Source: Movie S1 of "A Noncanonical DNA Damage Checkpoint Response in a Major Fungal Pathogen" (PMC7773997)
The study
The authors compare how two related budding yeasts, the human commensal and opportunistic pathogen Candida glabrata (haploid) and the model yeast Saccharomyces cerevisiae, respond to DNA damage, including damage by the DNA alkylating agent MMS. They examine protein phosphorylation, cell cycle progression, survival, cell division and gene expression.

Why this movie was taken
It is the no-drug control for a matching movie made with 0.03% MMS. Exponentially growing C. glabrata (reference strain ATCC 2001) carry a plasmid with NLS-RFP, a red fluorescent protein that marks nuclei; red is shown over a greyscale view of the cells. Cells sit on a pad of rich medium (YPD) with 1% low-melting-point agarose, without MMS, under a sealed coverslip at room temperature. Single panel, inverted microscope, one image every 10 min; described as a 6-h movie, though this file has about 33 frames and no printed clock. Scale bar 5 µm.

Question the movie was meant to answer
How do C. glabrata cells and their nuclei behave over several hours when no DNA-damaging drug is present?

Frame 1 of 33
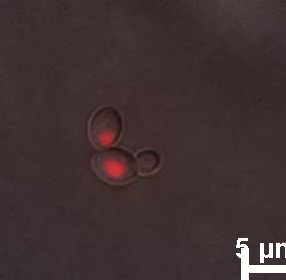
The lower *Candida glabrata* cell is partway through a division cycle. It carries a bud about half its own length, but its only nucleus, marked by NLS-RFP, is still in the mother. This puts it in S phase or G2/early M, before anaphase. The upper cell has no visible bud and a single compact nucleus, so it is probably in G1. The two touch end to side and may be mother and daughter from the previous division, though one frame cannot show that.

In budding yeasts, polarised secretion and wall synthesis build the daughter while the mother replicates its DNA. The nucleus then moves to the bud neck and the spindle pulls one chromosome set through it, after which cytokinesis separates the cells. Nuclear import concentrates NLS-RFP within an envelope that stays intact through mitosis, so the signal follows the whole nucleus, but not the DNA directly. The upper nucleus is smaller and dimmer, which could reflect cell-cycle stage, plasmid copy number or focus.

Alkylation by MMS stalls replication forks, and in *S. cerevisiae* the resulting checkpoint holds cells before anaphase. This drug-free control shows how bud growth, nuclear division and rebudding stay coupled in rich medium, and at what pace.

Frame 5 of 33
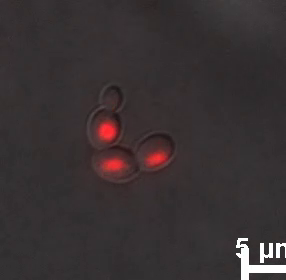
The lower cell has gone through nuclear division, giving mother and bud one nucleus each within the 40 min. Its nucleus first stretched toward the neck, and by about 20 min a small lobe had crossed into the bud. By 30 min two separate nuclei lay well apart, so passage and separation took roughly 10-20 min. This fits G2/early M at the start. In *S. cerevisiae*, dynein and kinesins position and elongate the spindle; similar motors probably act here. The mother's nucleus has since moved back toward the cell centre, as expected once a spindle disassembles, though the spindle is unlabelled. The bud kept growing to nearly mother size; cytokinesis cannot be resolved.

The upper cell has passed Start, supporting the G1 reading: a bud appeared by 20 min at the pole away from its neighbour and enlarged. Its undivided nucleus moved toward the cell centre and brightened, probably through NLS-RFP accumulation, though focus may contribute. It is probably replicating its DNA.

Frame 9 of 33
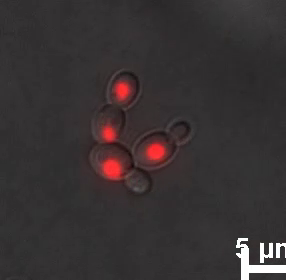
The lower pair has left mitosis and both cells have passed Start again. The mother rebuds first, with a hint of a bud at 50 min and a clear one by 60, beside its old neck. Its daughter buds by 70 min, at the pole away from the mother. Rebudding about 20-40 min after the nuclei separated indicates mitotic exit and a short G1. The daughter's small lag resembles *S. cerevisiae*, where smaller size and daughter-specific Ace2 delay Start; either could apply here. Haploid *S. cerevisiae* usually buds next to its birth site, but this daughter did not. Both nuclei became rounder and brighter, consistent with renewed NLS-RFP import.

The upper cell completed nuclear division. Its single nucleus at 50 min was an hourglass through the neck at 60 and two separate nuclei by 70, roughly 50 min after its bud appeared. The mother's nucleus remains at the far pole, probably where spindle elongation pushed it. No pre-anaphase arrest is evident.

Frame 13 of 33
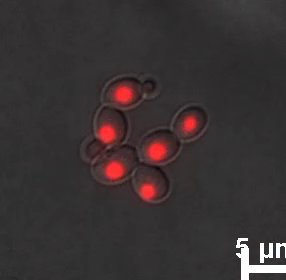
The lower mother and daughter both complete a second nuclear division, still about 10 min apart. The mother's nucleus pushes a faint NLS-RFP lobe through the neck at 90 min and has a separate partner in the bud by 100; her daughter repeats these steps at 100 and 110 min. Nuclear separations are thus about 70 and 80 min apart, with each division 40 min after the bud was clear. Small lobes becoming distinct nuclei within one frame indicate rapid anaphase without a long pre-anaphase hold. The new bud nuclei are smaller and dimmer, probably because they enclose less nucleoplasm and are still importing reporter.

The upper pair has passed Start. The daughter's bud begins as a nub at 100 min. In the same frame a bright refractile nub appears where the upper mother meets the lower mother, much as the lower mother's bud first looked at 60 min, and by 110 a clear bud stands there. It probably belongs to the upper mother, whose nucleus shifts toward it, although the crowded junction leaves ownership uncertain. If so, she budded opposite her daughter, so budding is not strictly axial. Six nuclei now occupy six cell bodies, and the two new buds remain anucleate.

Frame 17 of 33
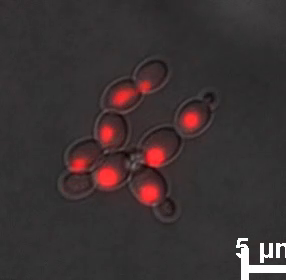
The upper mother completes mitosis, and her nucleus settles who owns the disputed bud: it approaches the shared neck at 130 min, stretches through it at 140 and leaves a separate nucleus in the bud by 150. Her nuclear separations are therefore about 80 min apart. Her first daughter is still in anaphase at 160, with a small NLS-RFP lobe just across the neck. Both buds first showed at about 100 min, so the daughter takes roughly 20 min longer between budding and anaphase.

The lower family passes Start again. The lower mother buds by 140, opposite her previous buds, so she uses both poles. Her newer daughter shows a nub at 140 and the other newly nucleated daughter at 150, each away from its mother. Their brighter nuclei support continued reporter import. The remaining lower cell's nucleus shifts toward irregular material in the crowded junction, possibly an out-of-focus bud. Mothers and newborns continue cycling, without a visible arrest.

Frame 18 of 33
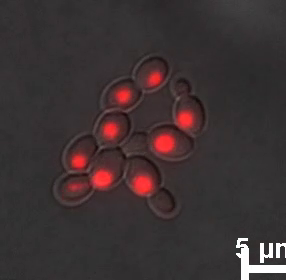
The upper family's first daughter completes nuclear division: the small lobe just across her neck at 160 min is now a separate nucleus in the bud. Her own nucleus has contracted and rounded, as expected when the spindle disassembles. She took about 100 min between nuclear separations, against about 80 for her mother, so the daughter's cycle is longer here.

The lower mother also passes a nucleus into the bud at her opposite pole. NLS-RFP there forms a dim streak pointing back toward her nucleus, so this is late anaphase or just after, about 70 min since her last separation. The upper mother's newest daughter touches the same bud, but received her nucleus too recently to be its likely source.

The lower mother's first daughter has a sizeable anucleate bud in the crowded junction, confirming the suspected hidden bud. Its sudden appearance probably reflects cells rotating as growth pushes them apart. The other two lower buds enlarge, still without nuclei.

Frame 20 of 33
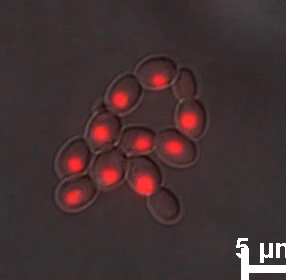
The lower mother's first daughter goes through anaphase. At 180 min her nucleus is drawn out along the cell axis, with a faint NLS-RFP strand reaching through the neck. By 190 min mother and bud hold separate nuclei, and hers is visibly smaller, as expected when envelope and nucleoplasm are shared out. About 80 min have passed since her last separation, close to her own mother's 70-80. The lower mother's streak in the opposite-pole bud has rounded into a compact, brighter nucleus, confirming that her division finished.

The lower mother's newer daughter is now poised for mitosis: her nucleus sits at the neck of a large, still anucleate bud, some 50 min after budding. That is somewhat slower than the earlier 40 min, but not evidence of arrest. The other young daughter's bud also lengthens without a nucleus.

A faint nub appears where the upper mother meets her first daughter. It is probably the mother's, 40 min after her last separation, but crowding leaves ownership open. Ten nuclei now occupy ten cell bodies.

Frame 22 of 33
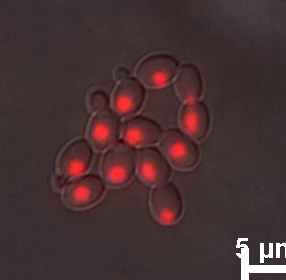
The lower mother's newer daughter completes her first nuclear division. At 200 min her nucleus is drawn into the neck and a dimmer NLS-RFP lobe has entered the bud. By 210 her own nucleus has retreated and its partner lies at the bud's far end, probably pushed there by the elongating spindle. The other young daughter is one step behind, with a small lobe just through the neck at 210. Both reach mitosis about 100-110 min after receiving their nuclei, against 70-80 for the founding mothers, so newborns again have a longer first cycle.

The upper family passes Start. The disputed nub is now a clear bud on the upper mother. Her first daughter buds by 210, about 40 min after her last separation. Another bud emerges where the upper mother's newest daughter meets the lower mother's opposite-pole daughter. It is probably the former's, since she got her nucleus earlier and it has shifted toward that junction. The lower mother shows no visible new bud.

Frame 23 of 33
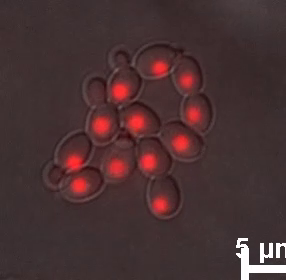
The lower family's other young daughter completes nuclear division. The lobe just through her neck at 210 min is now a rounded nucleus well inside the bud, and her own drawn-out nucleus has become compact. Her first cycle therefore took about 110 min between separations. In the neighbouring division, the nucleus at the bud's far end has moved inward and brightened, as expected when the spindle disassembles and NLS-RFP import resumes. Twelve nuclei now occupy twelve cell bodies.

Three clear buds keep enlarging without nuclei. The upper mother's nucleus is still away from her neck, about 30-40 min after budding, so she is probably in S phase or G2.

The lower mother has probably passed Start: a small cap appears at her junction-facing end, about 50 min after her last separation. She is blurrier and may be tilting, so overlap could mimic a bud. A tiny nub beside the daughter of the upper mother's first daughter may be hers, but ownership is uncertain.

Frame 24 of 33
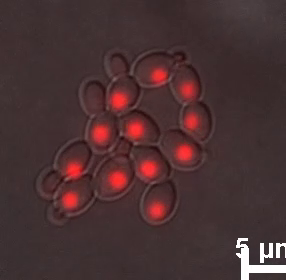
The colony is in a wave of bud growth, with no nuclear division completed over these 10 min: twelve NLS-RFP nuclei persist while at least six buds are anucleate. The lower mother has indeed passed Start. She is back in focus, and the cap at her junction-facing end is now a distinct bud, so overlap no longer explains it well.

Her opposite-pole daughter also buds, at the end away from her, about 50-60 min after receiving her nucleus, somewhat later than the 40 min of earlier newborns. Because a yeast normally grows one bud per cycle, this supports giving the older bud beside her to the upper mother's newest daughter, whose nucleus lies near that junction.

The nub by the daughter of the upper mother's first daughter has grown. She is the likelier owner, since the adjoining cell received its nucleus only recently.

The upper mother's bud lengthens while her single nucleus remains compact and away from the neck, so she is still before anaphase, not evidently arrested.

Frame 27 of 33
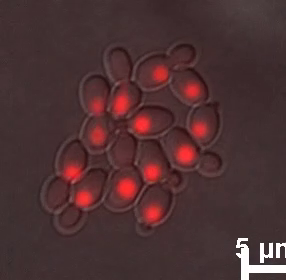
The upper mother breaks the pause in division. Her nucleus is still single at 250 min, and by 260 a separate nucleus lies just inside her bud while her own is smaller and dimmer, as expected when nucleoplasm is partitioned. Anaphase therefore fell between two frames. About 110 min have passed since her last separation, against about 80 before, so this cycle is longer. Crowding or illumination could contribute, but she does divide. Her first daughter is next: her nucleus lengthens toward the neck of a large, anucleate bud.

The lower family passes Start almost together. The lower mother's first daughter has a clear bud at 240 min, about 50 min after separation. Her newer daughter buds by 250, and that cell's own daughter by 260 at the far pole. A tiny nub on the remaining young daughter, and another probably belonging to the cell in the junction, suggest more to come.

The bud of the upper mother's first granddaughter, begun as a nub at 220 min, is now clearly joined to her and keeps growing while her nucleus stays round and undivided. The lower mother's bud also enlarges rapidly with its nucleus still in the mother, consistent with S/G2.

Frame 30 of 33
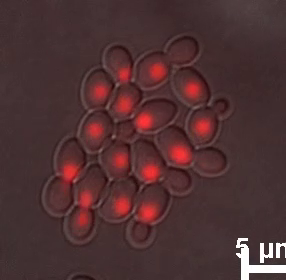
The colony starts a second wave of mitosis, rising from thirteen separate nuclei to fifteen, with a sixteenth forming. The upper mother's first daughter pushes an NLS-RFP lobe through her neck at 270 min and her bud holds its own nucleus by 280, about 110 min after her last separation. The lower mother's large nucleus stretches through the neck at 280, leaving two smaller ones by 290.

Her cycle took about 120 min against 70-80 earlier. Much of the delay follows budding: nuclear division came some 60-70 min after this bud appeared, against 30-40 before. Crowding, nutrient or oxygen limitation, or illumination could slow S/G2, but anaphase itself remains quick, so this is not a lasting arrest.

At 290 min the lower mother's opposite-pole daughter has an hourglass nucleus across her neck. The upper mother's newest daughter extends a dim lobe into the neighbouring bud, supporting her ownership of it.

Elsewhere, the junction bud and the remaining young daughter's nub enlarge without nuclei, so those cells have passed Start.

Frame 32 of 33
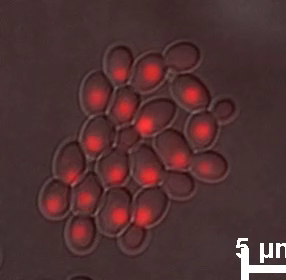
The second mitotic wave continues: three nuclear divisions finish, bringing the colony to eighteen NLS-RFP nuclei. The hourglass nucleus of the lower mother's opposite-pole daughter resolves into two by 300 min, about 130 min after she received her nucleus. The upper mother's newest daughter also completes division by 300, settling her ownership of the bud. Her first cycle took about 150 min, longer than the 100-110 of earlier newborns, so slowing extends beyond the founding mothers.

The lower mother's first daughter, at the colony edge, passes from one bright nucleus at 290 to a dim spot just inside her bud at 300 and compact nuclei by 310. That is 60-70 min after her bud was clear and about 110-120 min since her last separation, against 80 before, yet anaphase remains quick.

Five clear buds still lack nuclei. The oldest, on the daughter of the upper mother's first daughter, is 90 min old and nearly mother-sized, but her round nucleus stays away from the neck, so she is the slowest cell to reach anaphase. A small refractile body beside her enlarges, probably an out-of-focus bud from the adjoining young cell, though debris is possible. Several recently divided cells, including the upper mother, show no clear new bud, so G1 may also be lengthening.

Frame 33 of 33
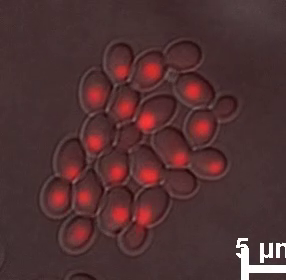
One more cell enters anaphase as the movie ends. In the daughter of the lower mother's newer daughter, a faint NLS-RFP lobe has just crossed the neck into a bud that was anucleate at 310 min, about 60 min after budding. It is still joined to or beside the mother's nucleus, so the count stays at eighteen separate nuclei. In the lower mother's first daughter, the bud's nucleus becomes brighter and moves toward the far end, probably as the spindle finishes elongating.

Beside the junction bud, a bright nucleus sits against the neck, so its cell is probably poised for mitosis. Four buds still show no nucleus. The upper mother's first granddaughter has kept one nucleus for about 150 min since receiving it and 100 since budding, with a nearly mother-sized bud and no approach to the neck. She is clearly delayed before anaphase, and the movie ends too soon to say whether she is arrested. The refractile body beside her is larger, favouring a nascent bud.

Two founding nuclei became eighteen in about 320 min, just over three doublings averaging roughly 100 min. Without MMS, budding and nuclear division stay coupled across generations, but later cycles lengthen and a long delay with a large bud can occur, which the comparison with the drug movie must allow for.

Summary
*Candida glabrata* proliferates by growing a bud, replicating its DNA in the mother and drawing one nucleus through the neck. NLS-RFP stays nuclear throughout, as expected of mitosis within an intact envelope. The movie begins with one budded, pre-anaphase cell and one apparently unbudded cell. Their first nuclear separations come by 30 and 70 min. Mothers rebud about 20-40 min after early divisions, and the founders divide again by 100 and 150 min, so early cycles last about 70-80 min. Nuclear passage usually takes 10-20 min, and daughter nuclei then round up and brighten. Six nuclei at 120 min become twelve by 220. Mostly bud growth follows until about 250, then a wave of mitosis yields eighteen separate nuclei by 310, with another anaphase under way at 320. The founders' last observed cycles stretch to about 110-120 min, and some newborns' first cycles to 130-150. Overall, nuclear number doubles about every 100 min.

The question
The movie answers it clearly for one small colony. Without MMS, cells keep budding and dividing. Buds receive a nucleus about 30-70 min after they appear in the first 220 min, and mostly 60-90 min later on. Frames 1, 13, 22, 27 and 33 show the growth. Frames 2-4, 7-8 and 29-30 show founder nuclei crossing the neck, and frames 22-23 show a daughter's division finishing. No cell lyses or loses its nucleus. In the matching MMS movie, by contrast, two early buds wait at least 100-150 min for a nucleus, and at least two cells lose compact NLS-RFP by 330 min.

It is a partial baseline for rates: cycles lengthen late, crowding hides some lineages, and four buds are still anucleate at the end, one of them after 100 min. The file covers about 320 min and shows neither DNA nor checkpoint activity.

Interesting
1. Later cycles slow, partly between budding and anaphase. The lower mother's interval rose from 30-40 to 60-70 min. The upper mother's first granddaughter has a bud from 220 min that is nearly mother-sized by the end, yet her nucleus is undivided and away from the neck at 320. Nuclear NLS-RFP also dims from about 240 min, which could be bleaching, dilution or display scaling. Oxygen, nutrients or light could cause the slowing. The slowing is fairly certain, the cause is not. Vary illumination, perfuse fresh medium and add replication and spindle markers.

2. Several cells bud away from their birth site, and the lower mother uses both poles, unlike the axial pattern usual in haploid *S. cerevisiae* (PMC3485267). Landmark use may differ in this strain, or confinement may alter it. Confidence is moderate, since crowding obscures some necks. Stain bud scars in uncrowded cells and examine landmark-gene mutants.

3. Newborns often take longer than mothers: 100-110 against 70-80 min at similar times, although the lower founder's first daughter took 80. Early newborns bud 30-40 min after receiving their nuclei, much like mothers. Most of their extra time falls after budding, about 70 against 30-50 min. Size control and Ace2, which in *S. cerevisiae* lengthen daughter G1 (PMC2756959), therefore do not easily explain it. Slower bud growth or a longer S/G2 in small cells is a guess. Confidence is moderate, with few lineages. Time budding, replication and anaphase in many mother-daughter pairs, and test *ACE2* deletion.

